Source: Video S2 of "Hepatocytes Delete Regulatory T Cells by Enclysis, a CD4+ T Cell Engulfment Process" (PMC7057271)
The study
The authors co-culture human hepatocytes, or liver cancer cell lines such as Huh-7, with human lymphocytes and use microscopy to follow how the two cell types interact and what becomes of the lymphocytes.

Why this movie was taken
It is part of the basic description of live T cells meeting hepatoma cells, filmed by time-lapse confocal microscopy. It is a side-view cross-section of a 3D image displayed in Zeiss Zen; another video gives the 3D view. Green is the hepatoma cell (most likely Huh-7 with the cytoplasmic dye CMFDA). Blue is most likely the T cells (the paper often labels them with the dye BMQC), but the caption does not say so; nor does it say what red is. The T cell type (primary CD4+ or Jurkat) is not stated. One panel; printed axes: X about 0 to 77 µm (numbers increase to the left), Z 0 to 12 µm. No clock is printed; the frame interval is unknown.

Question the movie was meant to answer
How do the hepatoma cell's surface and shape, and the T cell's position relative to it, behave over time during contact?

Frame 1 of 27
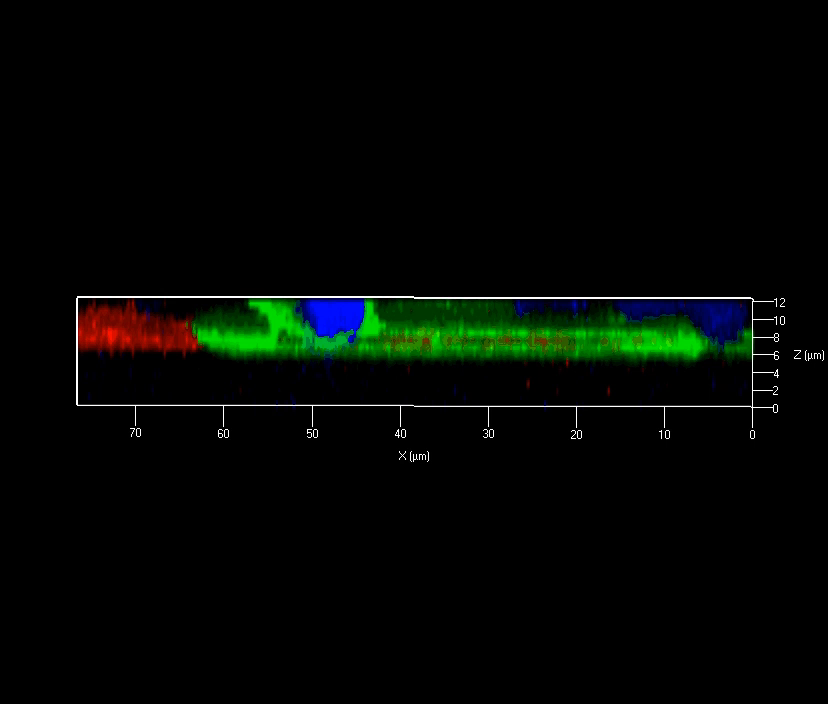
The hepatoma cell, probably Huh-7 filled with cytoplasmic CMFDA, is already holding a lymphocyte in a cup of its own cytoplasm. It lies spread and thin, some 55 µm across. Beneath the BMQC-labelled cell, probably a T cell about 7 µm wide, its layer is pressed down to roughly 2 µm, while on both flanks its cytoplasm rises to the top of the imaged volume.

T cells normally crawl over hepatocytes and adhere through integrins such as LFA-1 binding ICAM-1. Epithelial cells can answer with actin-driven membrane protrusions, and hepatocytes are known from other work to take in whole living lymphocytes. The flanking arms are therefore probably active protrusions, but a T cell pushing into a soft, passive surface could also make such a pocket. The experiment follows whether the arms extend, close or retract, and whether the T cell sinks, leaves or stays.

The volume cuts off the T cell's top, so a closed compartment cannot be judged, and axial blur could produce the apparent overlap at its underside. Fainter BMQC signal elsewhere over the hepatoma cell suggests further T cells. The neighbour carrying the third, unidentified label may be another, separately dyed hepatoma cell.

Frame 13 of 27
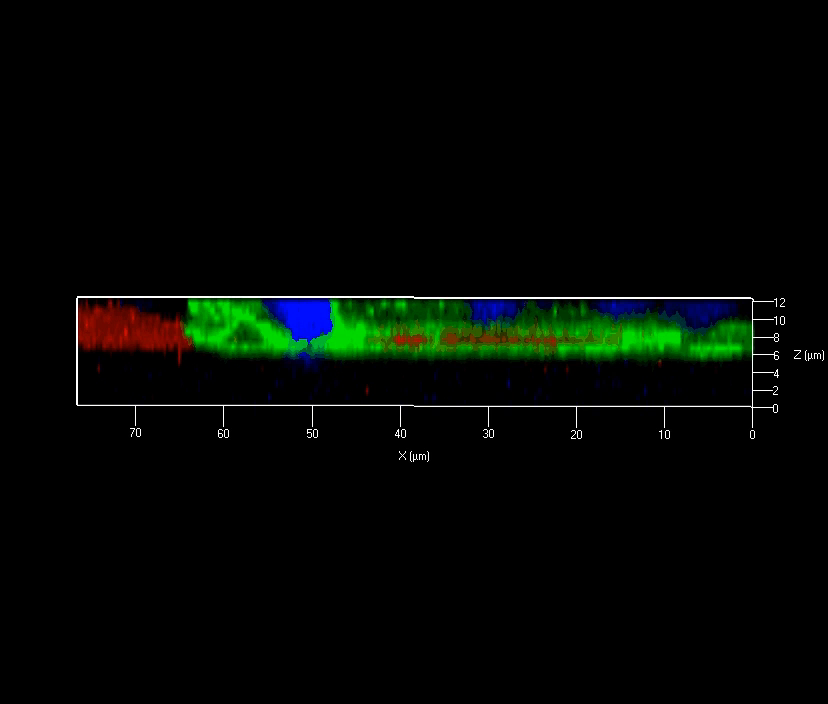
The hepatoma cell builds its cup up around the lodged T cell. Frames 1 to 12 repeat one time point, so all of the change comes in a single step at frame 13. A companion 3D view of the same field carries a clock, which makes that step about 10 minutes.

The T cell has moved about 3.5 µm toward the third-label neighbour, whose border shifted about 1 µm the same way, so a little of this may be drift. Its underside has narrowed to a blunt point but remains near 8 µm, so it has not visibly sunk. It is still widest at the top, so the cup is open above.

Hepatoma cytoplasm now fills the full height between T cell and neighbour, and the opposite wall is thicker. In the 3D view, raised flaps beside the T cell become a nearly complete ring over this step. A T cell denting a passive surface would not raise such flaps, so active ruffling, probably driven by actin, fits best; ruffling is described when hepatocytes capture T cells (PMC7247839). A larger CMFDA-poor hollow beside the T cell could be a vacuole or space beneath a folded arm.

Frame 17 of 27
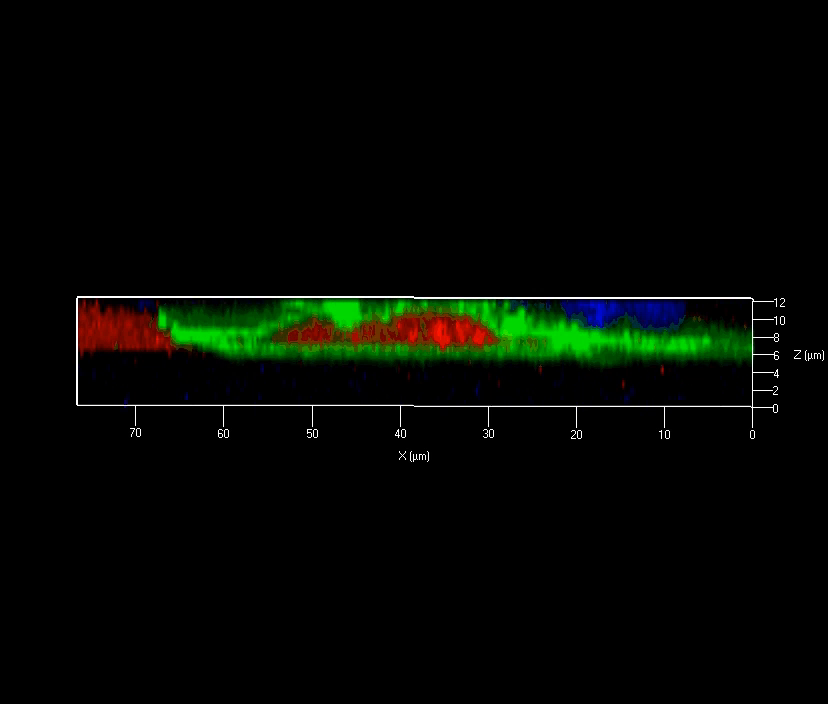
The T cell leaves the section but not the hepatoma cell. Over steps of about 10 minutes its underside first lifts from about 8 to 10 µm, then it disappears and hepatoma cytoplasm fills its place to the top of the volume. The companion 3D view at the same times still shows the T cell ringed by a raised collar, so the section now passes through the collar beside it. This is neither escape nor proof of engulfment.

The hepatoma edge advances steadily over the third-label neighbour, by about 2 µm over four steps, so these are successive moments of a living cell and not a random series of planes. Third-label material inside its outline swells from a thin band to a lens roughly 25 µm long, wrapped by CMFDA-labelled cytoplasm, while the 3D view shows the cell surface mounding up beside the T cell. The cell body is therefore probably thickening there. The lens may be its nuclear region or an overlapped cell.

A second BMQC-labelled cell, over the far part of the hepatoma cell, briefly dips a narrow point to about 7 to 8 µm, then shows a broad base near 9 to 10 µm. That could be a T cell probing and withdrawing, or an oblique cut.

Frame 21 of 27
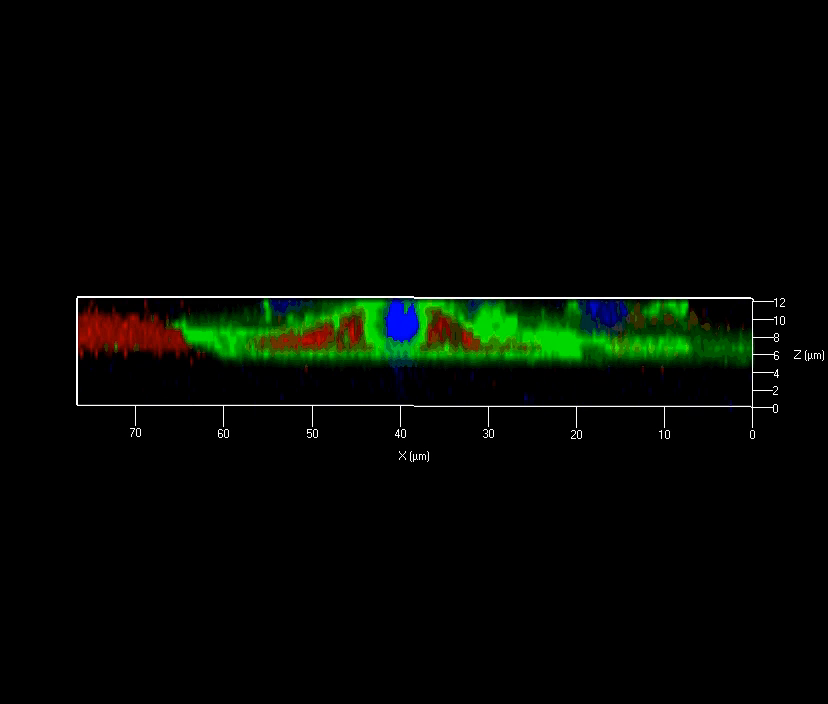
The hepatoma cell now holds the T cell in a deep pocket. A continuous wall of its cytoplasm lines both sides and the floor, leaving about 2 to 3 µm of cell beneath. The pocket appears at full depth in one step of about 10 minutes, where there had been unbroken hepatoma cytoplasm and third-label material. The companion 3D view shows one T cell inside a collar throughout, so this is almost certainly the same T cell coming back into the section.

The mouth of the pocket is now narrower than its belly. In this section the T cell is about 2 µm wide near the top but nearly 4 µm wide 2 µm lower, whereas at the start it was widest at the top. The 3D view agrees: the opening over the T cell shrinks to a small spot. The hepatoma cell is therefore probably drawing its collar in over the T cell.

The third-label body lies in two parts flanking the pocket, so the pocket probably indents or displaces it, as it might a soft nucleus, or the section cuts around it.

The T cell's section narrows from about 7 to 4 µm. Its underside lifts to about 9 µm and returns to about 8, so there is no net sinking. Its top still reaches the top of the volume, leaving complete closure unresolved here.

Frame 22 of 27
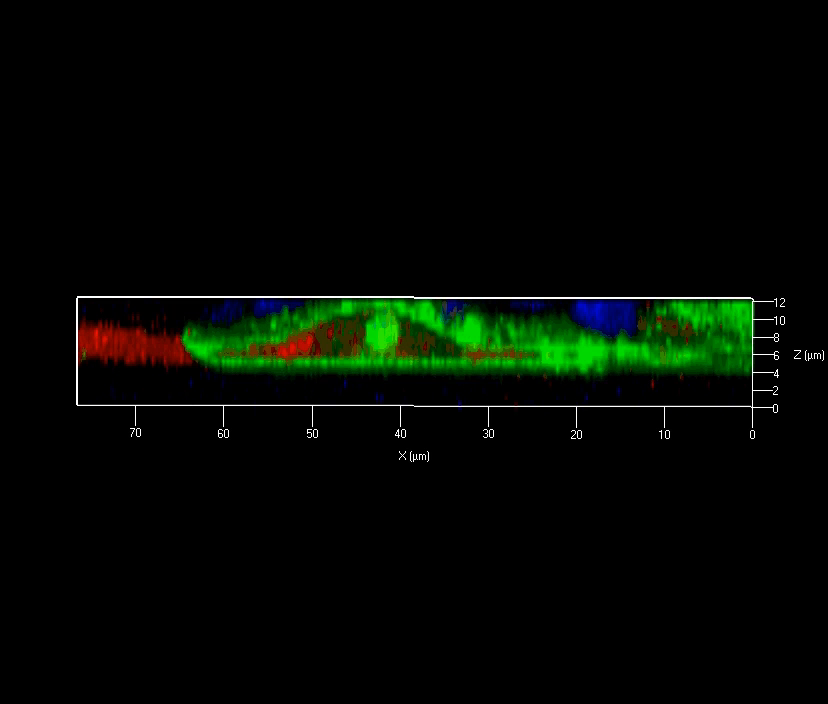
The hepatoma cell has probably closed over the T cell. Its deep pocket is gone from the section in one step of about 10 minutes, and a dense column of CMFDA-labelled cytoplasm about 4 µm wide stands almost where the T cell was, under a continuous cytoplasmic roof. The column carries almost no BMQC, so it is most simply the pocket's side wall. A companion cut through the same cell at this time still passes through the T cell, rounded and surrounded by hepatoma cytoplasm, and from above the opening is no longer seen. The T cell has therefore not left; the section runs beside it. A very narrow opening could still escape detection.

Third-label material flanks the column and again forms a lens.

The second BMQC-labelled cell, probably another T cell, now shows a broad profile about 8 µm wide in a shallow saddle of hepatoma cytoplasm, its underside near 8 µm. The hepatoma base and the third-label neighbour are both about 1 µm lower, so part of that depth is axial drift.

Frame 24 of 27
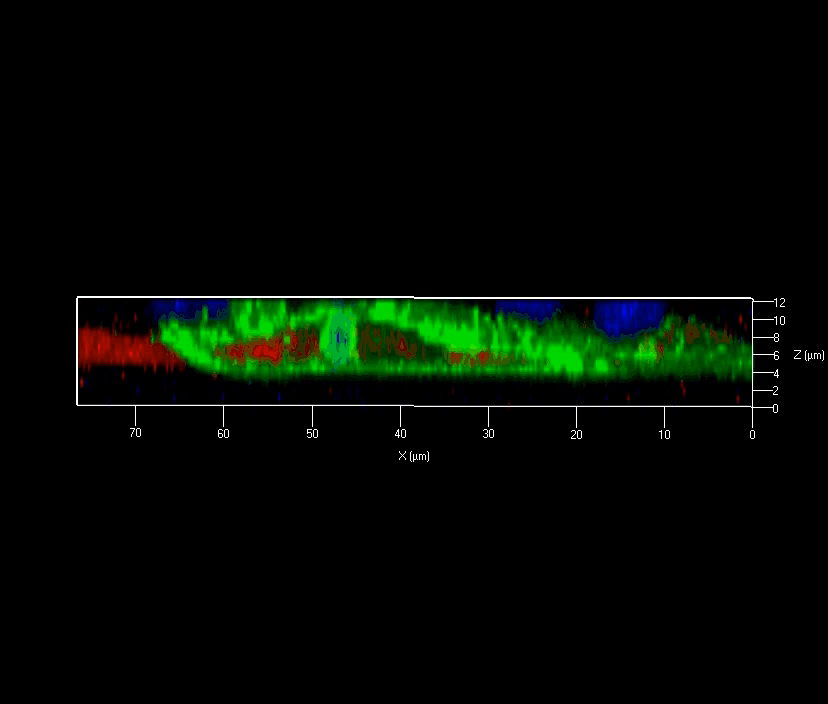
The hepatoma cell keeps the T cell inside it, and the section now grazes that cell. A small BMQC core, strongest near 7 to 9 µm, appears within the CMFDA-labelled column, and the third-label lens still flanks it. At the first of these two steps, about 10 minutes apart, a companion cut through the same cell shows a rounded T cell held within the hepatoma cytoplasm. The mixed signal is therefore most simply the T cell's edge blurred with its surrounding wall. A breaking-up T cell or dye transfer between the cells would also fit.

The column moves about 5 µm toward the third-label neighbour while the second T cell shifts about 3 µm the other way, ruling out rigid drift alone. The engulfed cell is probably being carried within its host.

A thin hepatoma flap extends over the neighbour, then is replaced by a blunter edge, as a ruffle might be. At the far end, the tall cytoplasm drops to about 8 to 9 µm, leaving a brief isolated flap. The companion cut shows the same tall sheet shrinking to fragments, so this is real retraction.

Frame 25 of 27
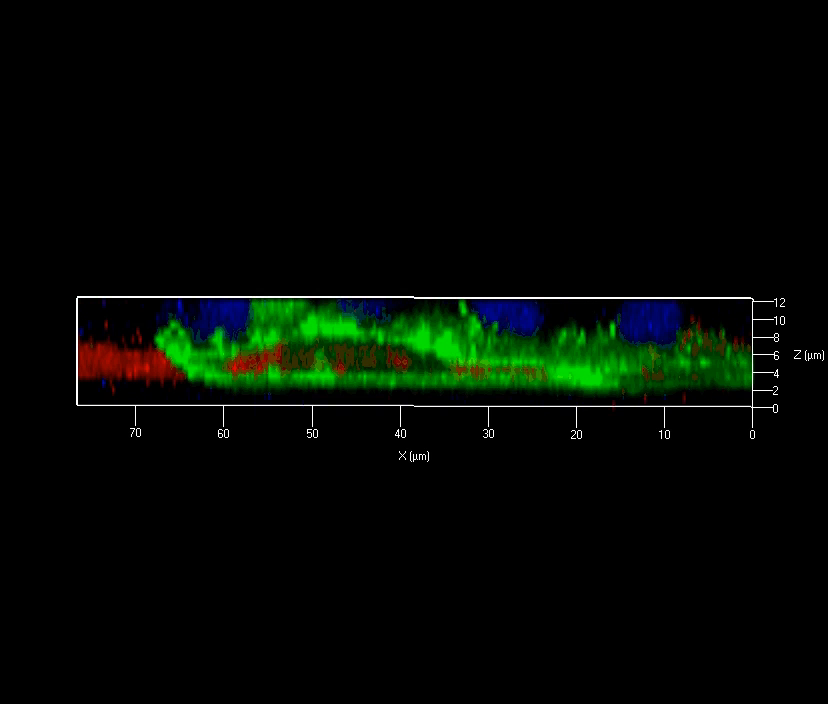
The hepatoma cell now carries BMQC-labelled cells, probably T cells, at four places along its upper surface, with none visible deep inside this section. The mixed BMQC/CMFDA column has gone in one step, leaving a continuous cytoplasmic roof and floor around an unbroken third-label lens about 20 µm long. The T cell had already been enclosed and had slipped out of the section before, so it probably lies just beside the section again; release within one step of about 10 minutes cannot be excluded. If the lens is the nuclear region, the section now passes through it clear of the T cell's pocket. Faint BMQC signal above the roof, a few µm from the column's former place, is more likely another T cell resting there than one departing.

The hepatoma base and the neighbour both sit about 1.5 µm lower, so axial drift probably brings more of each T cell into the volume. It also accounts for the far T cell's roughly 1 µm descent, so that cell is not sinking. Near the neighbour, a T cell lies between a raised hepatoma edge and tall cytoplasm, with its underside near 8 µm. The companion 3D view shows a new ruffle rising beside a second T cell about 20 minutes earlier, so cupping is probably not unique to one T cell.

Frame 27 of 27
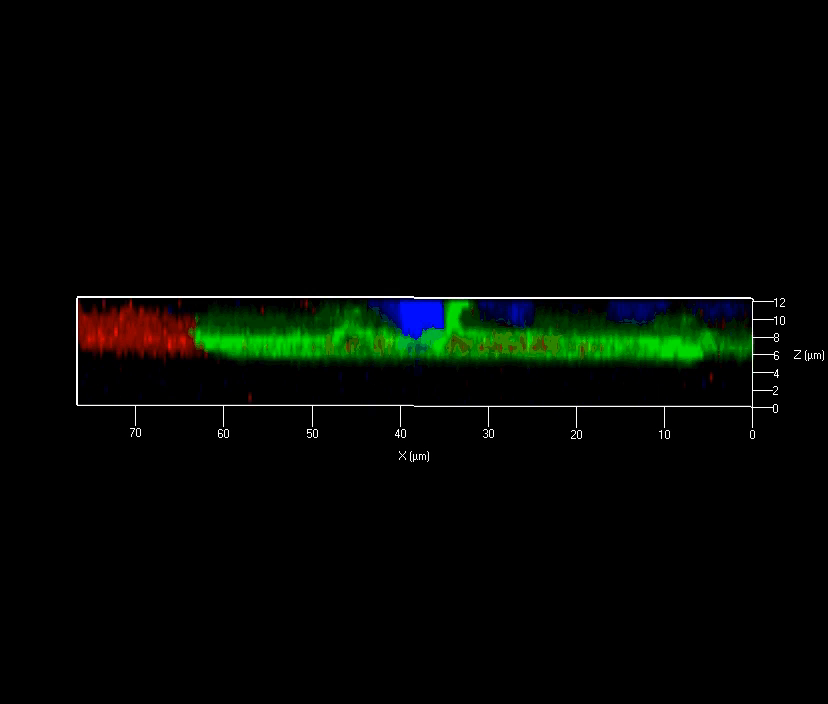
The hepatoma cell still has the T cell inside it at the last new time point, one frame before this one: the mixed BMQC/CMFDA column has returned beneath the cytoplasmic roof and splits the third-label lens again. Release of the T cell, possible while the column was missing, is therefore unlikely. BMQC signal even appears below the hepatoma base, so axial blur exaggerates how deep the T cell lies.

The final frame is almost certainly the recording starting over, not a later event. It matches the time point about 10 minutes before the opening frame: the hepatoma base and its neighbour return to their starting height, 3 to 4 µm up, the mound and lens are gone, and the T cell lies in an open cup with only one arm, about 2 µm wide, rising on the side away from the neighbour. The companion 3D view shows the same single flap at that moment and none 10 minutes before it. Read in true order, the hepatoma cell raises one arm and then, by the opening frame, has arms on both sides of a T cell that has meanwhile moved about 9.5 µm toward the neighbour. This is neither escape nor a second capture; it shows the ruffle at an early stage.

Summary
The hepatoma cell, probably Huh-7, raises ruffles around a T cell lying on it, forms a collar, and draws the collar in until the T cell lies inside. Companion 3D and side views of the same field, which carry a clock, show that each step here is about 10 minutes; this section often misses the T cell. ICAM-1 helps T cells adhere to hepatocytes, and ruffles accompany their capture (PMC7247839); neither adhesion molecules nor actin was labelled here.

In true order, frame 27 comes first, about 10 minutes before frame 1, because the recording starts over at its end. Frame 27 shows a T cell with one hepatoma arm beside it, and frame 1 arms on both sides. By frame 13 (10 minutes after frame 1) cytoplasm fills the space toward the third-label neighbour. At frames 16 and 17 (about 30 to 40 minutes) the section passes beside the T cell. At frames 18 to 21 (about 50 to 80 minutes) it lies in a deep pocket whose mouth is narrower than its belly. At frame 22 (about 90 minutes) a cytoplasmic roof is continuous. A mixed BMQC/CMFDA column at frames 23, 24 and 26 marks the edge of the enclosed T cell. The last new time point, frame 26, is about 125 minutes after frame 1.

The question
Largely answered, with the companion views. The hepatoma surface is active: flaps stand up beside the T cell, curve into a ring and narrow over it. In this section the T cell is widest at the top in frames 27, 1 and 13, but only about 2 µm wide near the top in frames 18 and 21, against about 4 µm lower down. From above, the opening is gone by about 80 to 90 minutes after frame 1.

The T cell moves about 9.5 µm toward the neighbour between frames 27 and 1, and 3.5 µm more by frame 13. Its underside stays about 2 µm above the hepatoma base through frame 21, so it is taken in mainly by cytoplasm rising around it, not by sinking. The later lowering of everything, by 3 to 4 µm, is axial drift. Most other T cells on the hepatoma cell are not enclosed in this time.

Limits: a very narrow remaining opening, and release after the companion views end, cannot be strictly excluded. The column's return at frame 26 argues against release. Actin is inferred.

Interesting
1. The arm and the T cell travel together, both about 9 µm nearer the neighbour in frame 1 than in frame 27. The ruffle may follow a crawling T cell or be continually rebuilt around it. Moderate confidence. Test: track full volumes with LifeAct in the hepatoma cell, with and without Arp2/3 inhibition.

2. Third-label material inside the hepatoma outline is split where the pocket or column lies (frames 21, 22, 24) and unbroken at frame 25. The T cell may indent the nuclear region or an overlapped cell. In neighbours this label fills the cytoplasm and spares the nucleus, so it does not itself mark a nucleus. Moderate confidence in the association, low in deformation. Test: a nuclear or lamin reporter in thicker volumes.

3. BMQC and CMFDA coincide in the column at frames 23, 24 and 26. Blur between the enclosed T cell's edge and its wall is likeliest; early breakdown of the T cell or dye transfer is possible. Low confidence in breakdown. Test: membrane reporters in both cells, an outside-only antibody against the T cell, an acid sensor and single-dye controls.

